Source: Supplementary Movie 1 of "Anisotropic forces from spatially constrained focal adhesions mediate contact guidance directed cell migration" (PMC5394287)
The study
The authors plate human breast and pancreatic carcinoma cells on collagen-coated polymer substrates that are either flat or carry parallel submicrometre ridges and grooves (a model of aligned collagen fibres), and ask how cells sense and respond to such topography.

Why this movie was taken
It is part of the first description of cell behaviour on the substrates. Untreated MDA-MB-231 cells, a highly metastatic human breast carcinoma line, are filmed on one substrate where a flat and a ridged area lie side by side. Greyscale transmitted light (phase-contrast appearance), no fluorescent marker. Single panel; a roughly horizontal line across the middle separates the two areas. They are not labelled; faint vertical lines in the upper area suggest that it is the ridged one, with ridges running vertically. Printed clock 0 to 180 min over 61 frames, so about 3 min per frame. Scale bar 20 µm.

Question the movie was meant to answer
How do the shape, protrusions and movement of the cells compare on the two areas, and what happens when a cell meets the boundary?

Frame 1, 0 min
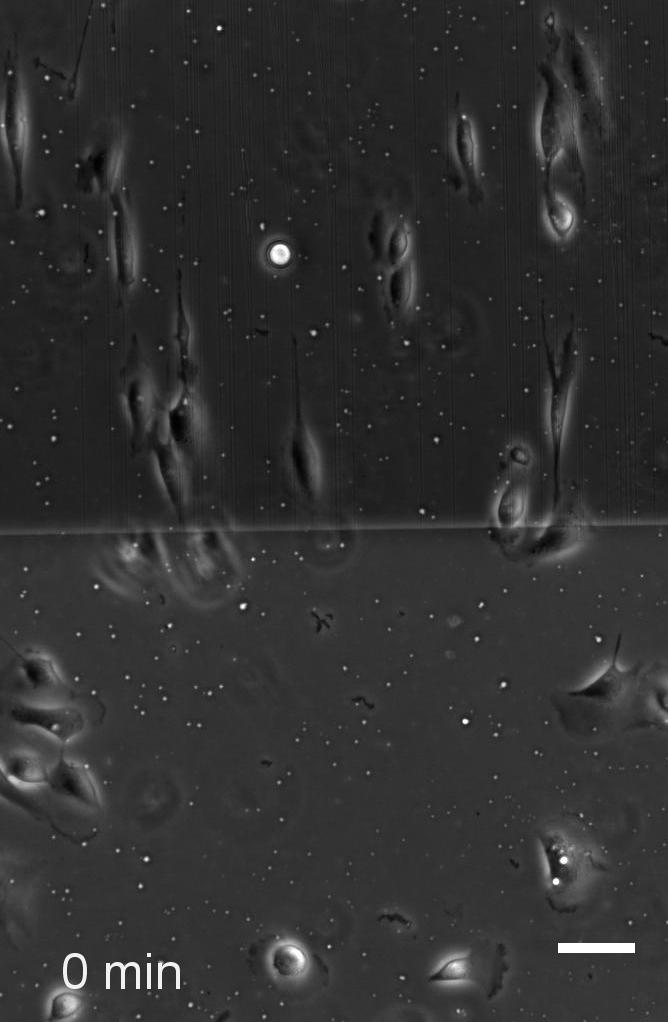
These are MDA-MB-231 breast carcinoma cells, mesenchymal-like cells that largely migrate individually. In such cells, Arp2/3-driven actin assembly pushes out lamellipodia, integrins grip the collagen coat, and myosin II contracts the body and retracts the rear. Submicrometre ridges probably restrict where adhesions can form and lengthen, favouring protrusion along the ridges over protrusion across them. The experiment places that cue beside a flat, likewise collagen-coated surface, so the same cells can be compared on both and followed across the boundary.

The two populations already differ, so the cells have responded to topography before filming began. On the presumed ridged area, most cells are narrow spindles aligned with the faint lines, many tapering into thin processes tens of micrometres long. On the flat area, cells lack a common axis: some are polygonal, others extend broad, thin lamellae, and one near the scale bar has a fan with an irregular dark rim, probably ruffling. A few are more compact and rounded.

At the boundary, one group shows both forms side by side: a slender, forked process runs up the ridges, while a broad lamella spreads onto the flat side. Whether these belong to one cell is unclear. A single frame shows shape, not direction or speed of movement.

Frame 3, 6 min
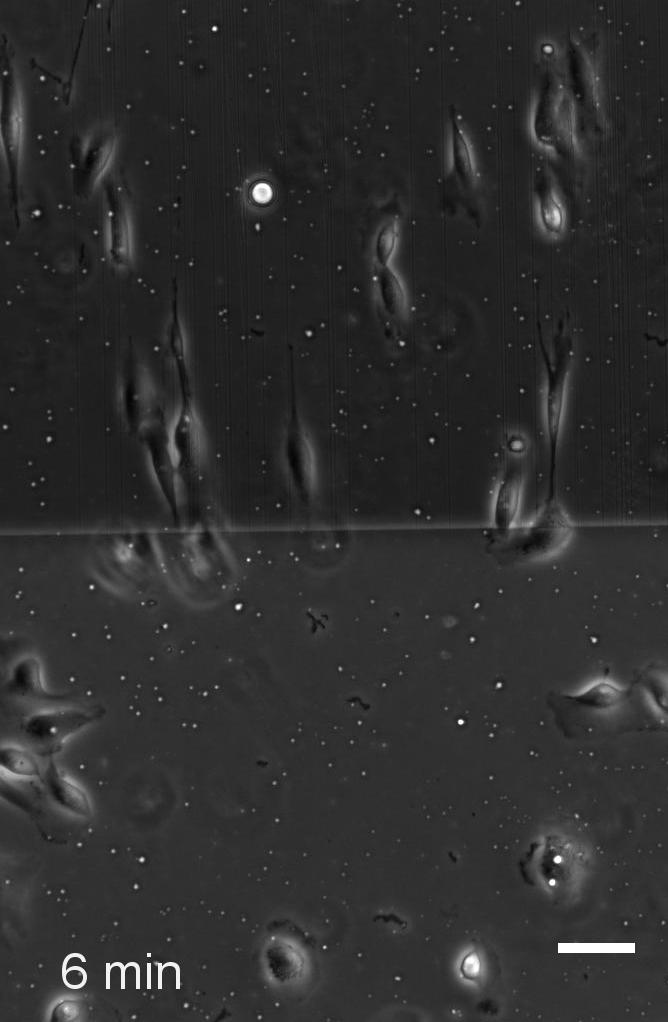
Cells on the flat area are rapidly redirecting their protrusions, while most cells on the presumed ridged area remodel along one axis. On the flat side, the fan-shaped cell withdraws its pointed tail, loses most of its broad fan and rounds up, keeping only a small dark ruffle on another side. Two neighbours develop dark, irregular rims on sides that lacked them at the start. Such switching in minutes suggests local bursts of actin assembly, probably Rac- and Arp2/3-driven, without a lasting front.

On the ridges, one spindle cell shortens its lower end by roughly 10 µm, while another advances a few micrometres the opposite way, so the ridges set an axis rather than a direction. A paired cell loses its sideways lamella and narrows, consistent with weaker support for protrusion across ridges.

At the boundary, the cell with the broad lamella draws in the thin sheet it had spread onto the ridged side and rounds up there. Its opposite edge raises only a brief dark ruffle at 3 min and gains no ground; the forked process up the ridges persists. Six minutes is too short to compare net migration.

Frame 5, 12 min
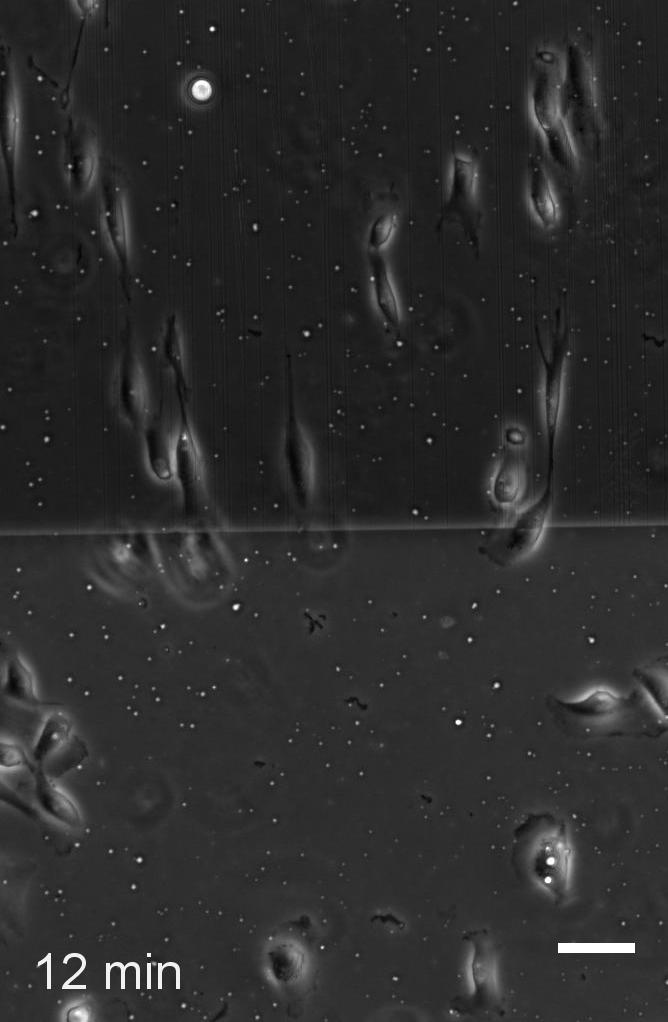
The cells on the ridges now show a full step of directional migration. One spindle cell keeps its upper tail until about 9 min, then withdraws it by more than 10 µm within the next 3 min, while its lower front advances and splits into two prongs along the ridges. This suggests that rear adhesions resisted pulling until they released, probably under myosin II tension, while ridges guided actin growth at the front. Another spindle cell lengthens downward by several micrometres.

At the left of the boundary, a spindle whose lower tip had reached the edge of the ridges does not go on. It holds that tip until 9 min, then pulls it back by about 12 µm in 3 min and ends blunt, so meeting the boundary can end in withdrawal along the same axis. Whether the edge itself caused the release is not shown.

On the flat area, the rounded cell near the scale bar respreads in minutes, with ruffles at both ends. The cell above it gathers its protrusion into one crescent-shaped front opposite a straight edge, so flat-area cells can polarise, though without a shared axis.

In the right-hand boundary group, the broad lamella narrows and tapers toward the foot of the forked process; one cell or two touching cells would both fit. Its ridge-side neighbour shortens and rounds up without crossing.

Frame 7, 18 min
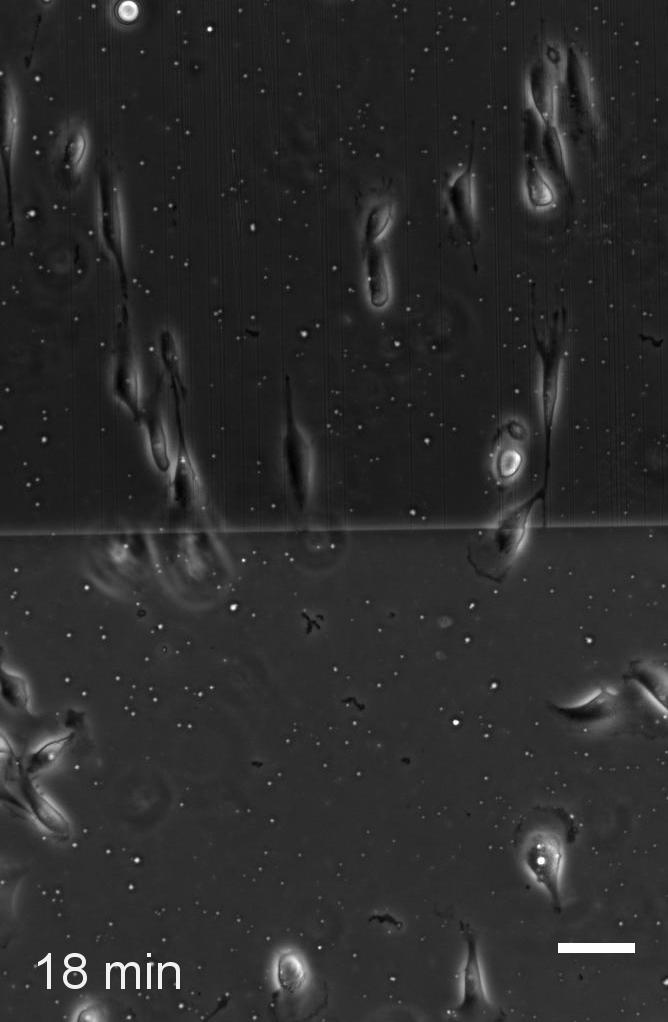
The ridge cells are shortening and regrowing their ends along one axis, so the earlier downward step was not lasting polarity. That cell loses one prong and extends the other slightly, while a thin process reappears at its upper end. In the central pair, the lower cell holds its pointed tip until 15 min, then pulls back about 9 µm and becomes blunt by 18 min: slow tension followed by abrupt release, probably actomyosin overcoming adhesion. The spindle nearest the boundary shortens its tail by about 5 µm but does not cross.

On the flat area, the crescent-fronted cell swings its lamella around its body and forms a tapered tail opposite, showing that polarity can turn freely here. Another cell rounds while its protrusion shifts to the opposite side.

At the boundary, the lamella spreads further onto the flat side. The forked cell's lower process now continues past their junction to the boundary, so these are probably two touching cells. The ridge-side neighbour rounds further; contraction or mitotic entry are possible.

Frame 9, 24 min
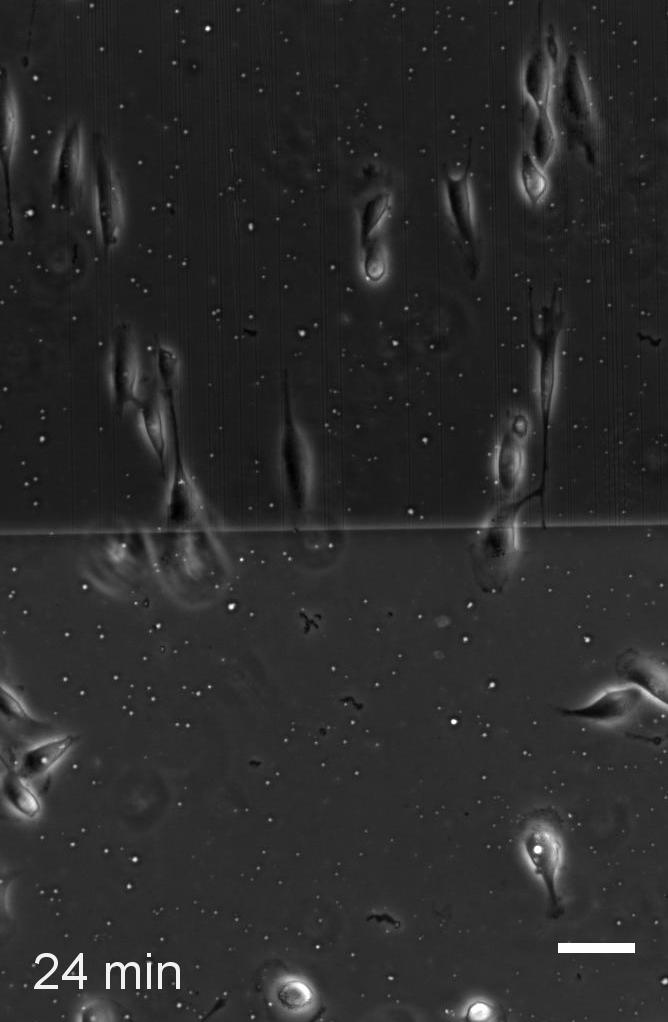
Cells on both areas are releasing ends of their bodies and contracting, but ridge cells respread along one axis. The long left-hand spindle stays nearly in place until 21 min, then draws up its lower tail and advances its upper end, shifting about 10 µm by 24 min. This again suggests tension stored against rear adhesions, then released. Its compact neighbour elongates parallel to it, while the lower cell of the central pair shortens and rounds.

On the flat area, the cell near the bottom loses its long upward process within 3 min and is round by 24 min, probably through adhesion loss and contraction. The cell above the scale bar keeps its front and tail and advances about 3 µm, so polarity can last several minutes without ridges.

At the boundary, the lamella narrows as its cell moves further onto the flat side, stretching a thin link to the ridge-side process. The rounded ridge-side neighbour re-elongates, making mitotic entry unlikely.

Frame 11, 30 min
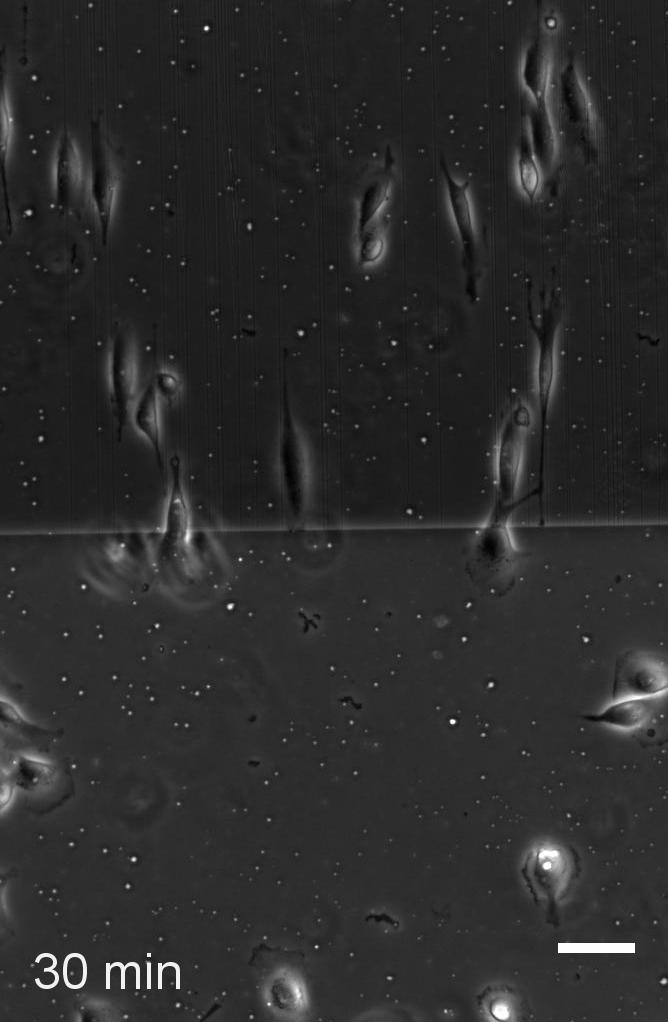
A boundary cell now releases its rear from the ridges. The cell on the left held a tail of about 40 µm along the ridges until 24 min, then drew it in by roughly 20 µm by 27 min and more slowly, by about 7 µm, by 30 min. Its body became compact at the boundary, probably through adhesion release under myosin II tension. Blurred arcs there hide whether its front has crossed. Other ridge cells lengthen by 5–10 µm in opposite directions, but along the same axis.

On the flat area, the cell above the scale bar loses its front and raises ruffles on its flanks while keeping its tail, so its polarity was temporary. Both round cells at the bottom respread with ruffled rims, and a pointed cell at the left replaces its tip with a broad lamella on another side within 6 min.

In the right-hand boundary group, the flat-side lamella widens with a ragged rim, and the ridge-side neighbour lengthens toward it. The link to the forked cell persists, so it may be holding the lamella's cell back.

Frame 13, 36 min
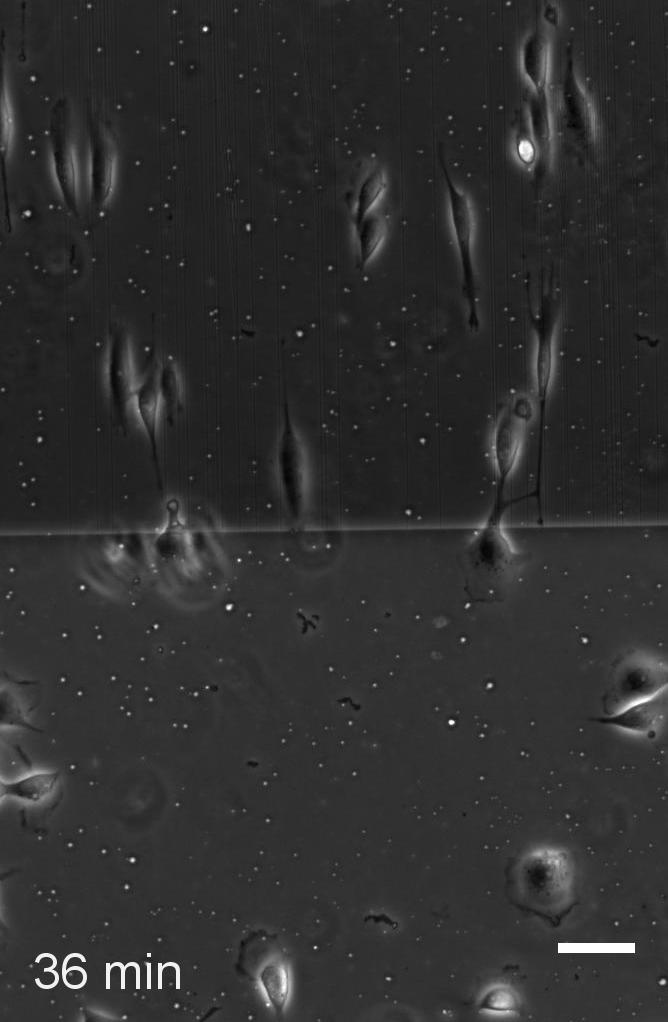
Contraction and respreading continue on both areas, but ridge cells rebuild along the ridges while flat-area cells can make a new front on any side. The long left-hand spindle pulls in its lower tail by about 10 µm within 3 min, as its neighbour lengthens by a similar amount. The spindle right of the central pair pushes its lower tip about 7 µm down the ridges and loses the small upper side prong. The lower cell of the central pair respreads from round to tapered. One ridge cell at the upper right instead becomes compact and bright by 36 min; contraction or early mitotic rounding could explain this.

On the flat area, the cell above the scale bar flattens and builds a lamella around its former tail, so its rear becomes protrusive, probably through renewed Rac-driven actin assembly.

At the left boundary, the tail shortens another 12 µm, leaving about 8 µm on the ridges; the body has reached the boundary, but blur still hides its front. The right-hand lamella advances only about 2 µm while the link holds, compatible with tethering.

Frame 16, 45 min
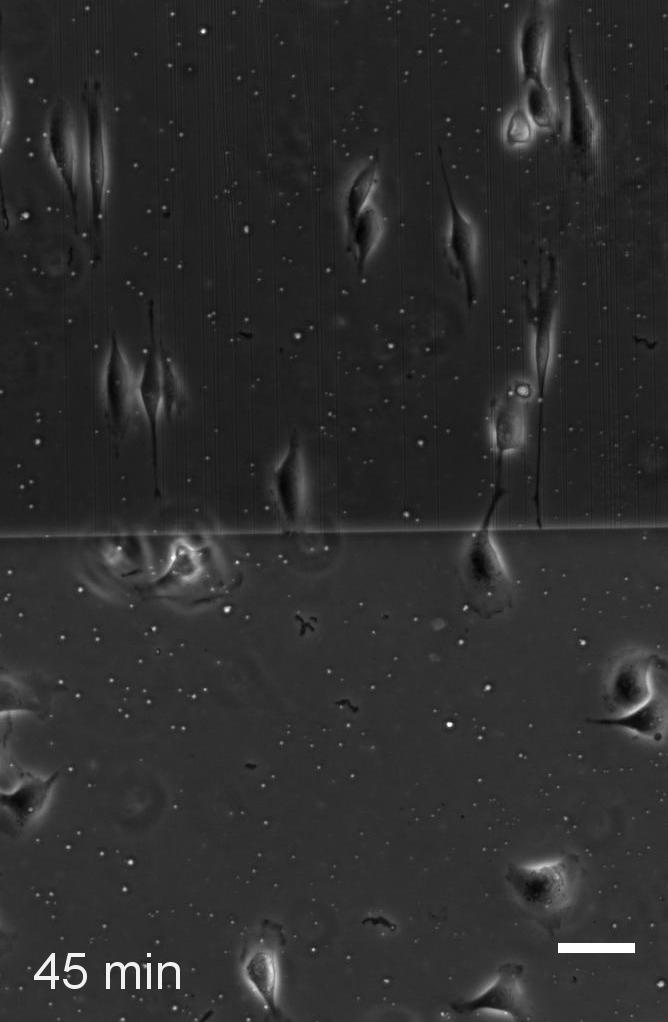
A carcinoma cell has now crossed from the ridged to the flat area and changed shape. The left boundary cell draws in its last tail by about 42 min; by 45 min its body lies beyond the boundary and a lamella about 25 µm wide spreads there. The axial restraint therefore probably came from the ridges and lifts within minutes. The spindle to its right pulls in its upper tail by about 10 µm within 6 min and settles its body close against the boundary, but has not visibly crossed.

In the right-hand group, the link to the forked cell lasts until 42 min and is gone by 45 min. The lamella's cell becomes teardrop-shaped and advances about 4 µm, slightly faster at the end, weakly supporting tethering; its stalk, which runs up to the ridge-side neighbour, still holds.

On the ridges, the right-hand cell of the upper left pair lengthens by roughly half and narrows. The bright rounded cell at the upper right dims and widens a little but stays round, so contraction and early mitotic rounding both remain possible.

On the flat area, the round cell at the bottom right polarises, forming a ruffled front and an opposite tail.

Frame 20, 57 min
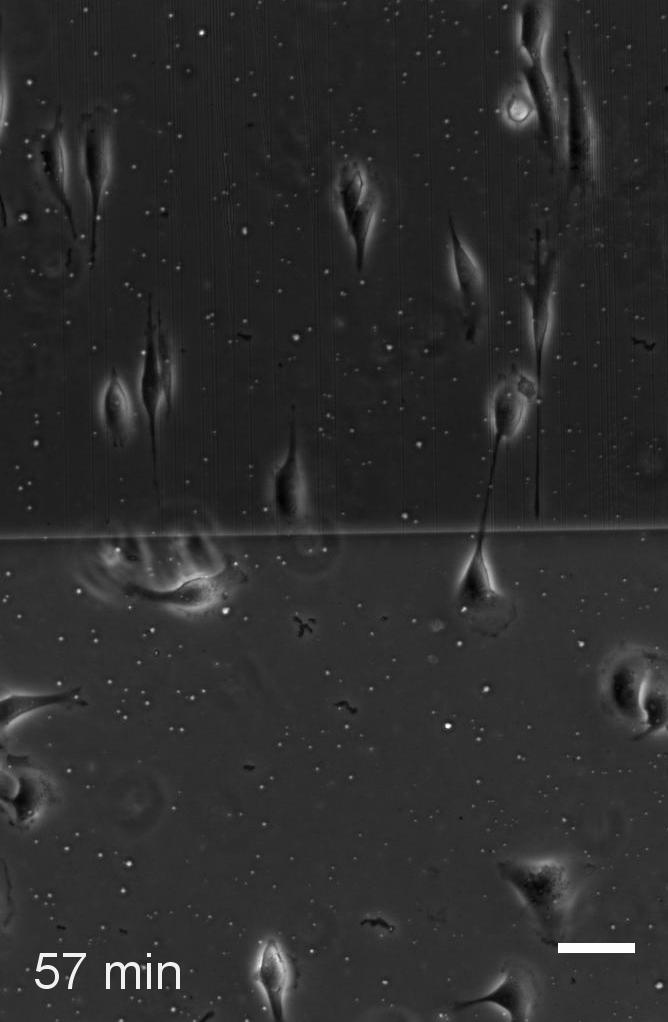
The boundary cell on the right pulls onto the flat area against a restraint on the ridges. Its stalk loses a kink by 48 min, then thins into a straight strand about 30 µm long ending at the ridge-side neighbour, while its lamella advances about 5 µm. The strand runs oblique to the ridges, so it is probably taut and largely unattached to the substrate between its ends; which of the two cells owns it is unclear.

The cell that crossed on the left elongates parallel to the boundary, almost perpendicular to its former axis, supporting loss of ridge guidance. The spindle stopped at the boundary instead regrows its tail by about 6 µm up the ridges.

Farther up, the spindle right of the central pair retracts its upper tail by about 17 µm, mostly by 51 min, and advances its lower tip about 9 µm, completing another axial step. On the flat area, the lower cell of the right-edge pair loses its pointed process by 54 min, while its neighbour keeps the broad rounded margin it already had; the bottom-right cell keeps its tail.

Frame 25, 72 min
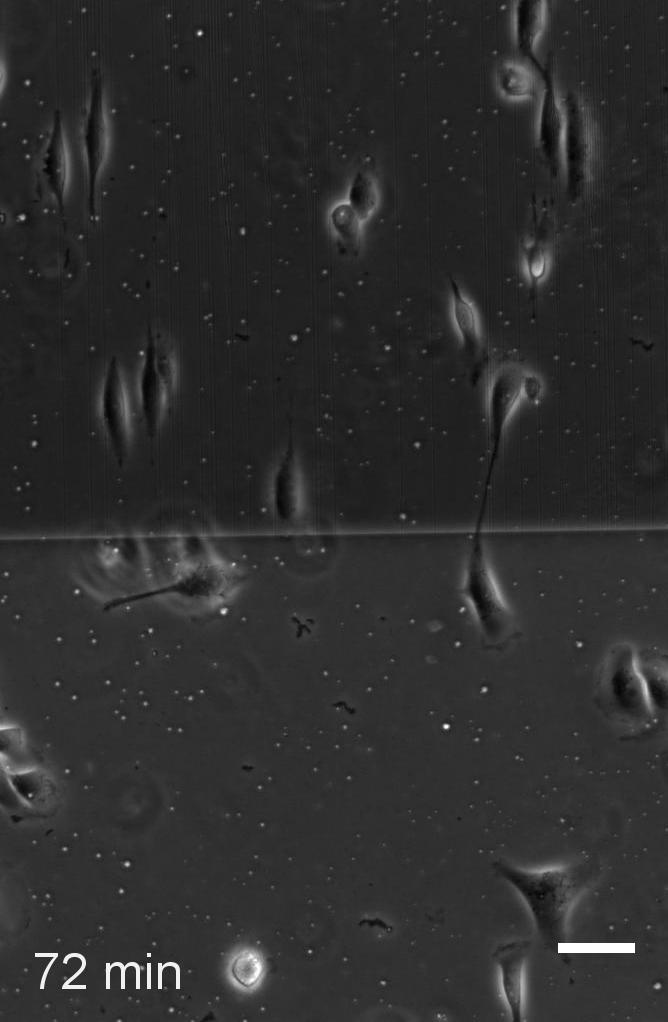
Stored tension is released on both areas, but recovery follows the ridges only on the ridged side. The forked ridge cell shortens its long lower process by about 6 µm by 60 min, then loses about 45 µm within 3 min and becomes compact, probably as myosin II tension overcomes the adhesions. By 72 min a thin process reappears below it, on the same axis. The right-hand spindle of the upper left pair instead extends its upper end about 10 µm over 12 min before its tail pulls in a similar distance in the last 3 min, a front-first step. In the central pair, the two cells slide past each other between 63 and 72 min, the upper one moving down and the lower one up, so neighbours can take opposite directions on the same ridges.

On the flat area, the left-edge cell's pointed process thins and is gone by 69 min. The bottom-right cell drops its tail and builds a front about 90° away. A neighbour rounds brightly; contraction or early mitosis could explain this.

At the right boundary, the strand persists while the lamella narrows and its cell elongates, advancing about 3 µm, compatible with tethering. The body of the boundary spindle still does not cross.

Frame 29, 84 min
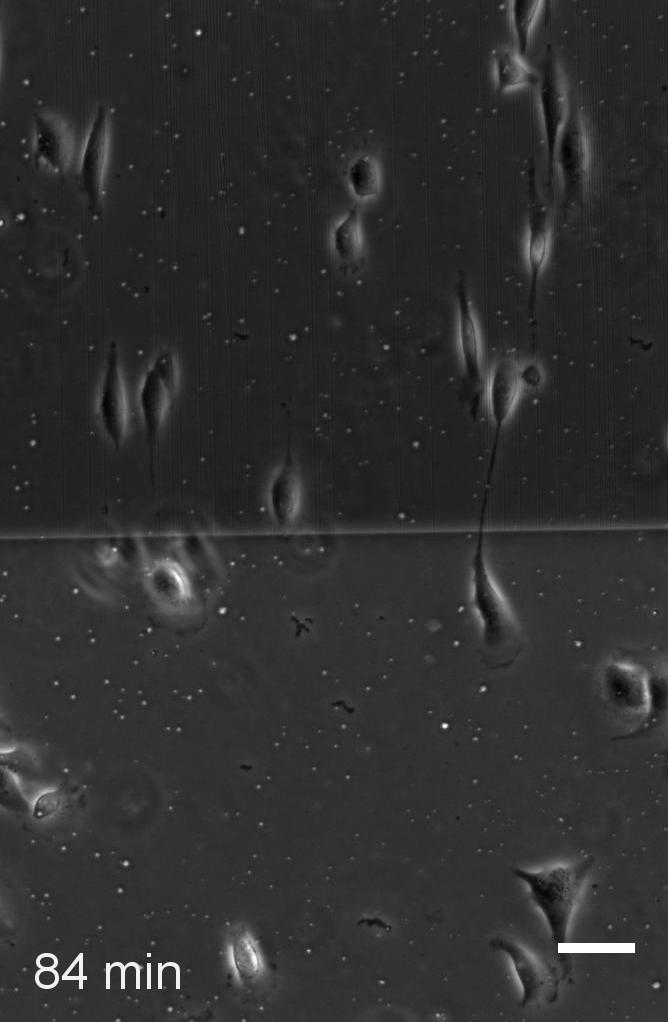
Tail release and repolarisation dominate this interval, and the freedom of the flat surface is clearest in the cell that crossed on the left. It pulls in about 12 µm of its 20 µm tail by 75 min and the rest by 78 min, probably by adhesion release under myosin II tension. It becomes compact, then spreads a lamella away from the boundary, roughly 90° from its former axis. The bottom-right cell keeps its tail until 78 min, drops it by 81 min and forms a crescent with a front on its side. The bright round cell elongates with ruffled ends, making mitotic entry unlikely.

On the ridges, the spindle right of the central pair contracts by 75 min, then regrows along its axis; the forked cell extends its lower process by 5–10 µm. The central pair, having exchanged order, pulls apart along the ridges and has separated by 84 min. One upper-left spindle instead becomes short and polygonal, so ridges bias shape without dictating it. The upper-right ridge cell that rounded by 36 min turns angular with a short side process, which makes mitosis unlikely there.

At the right boundary, the lamella advances about 5 µm despite the persisting strand: any tether slows protrusion without stopping it.

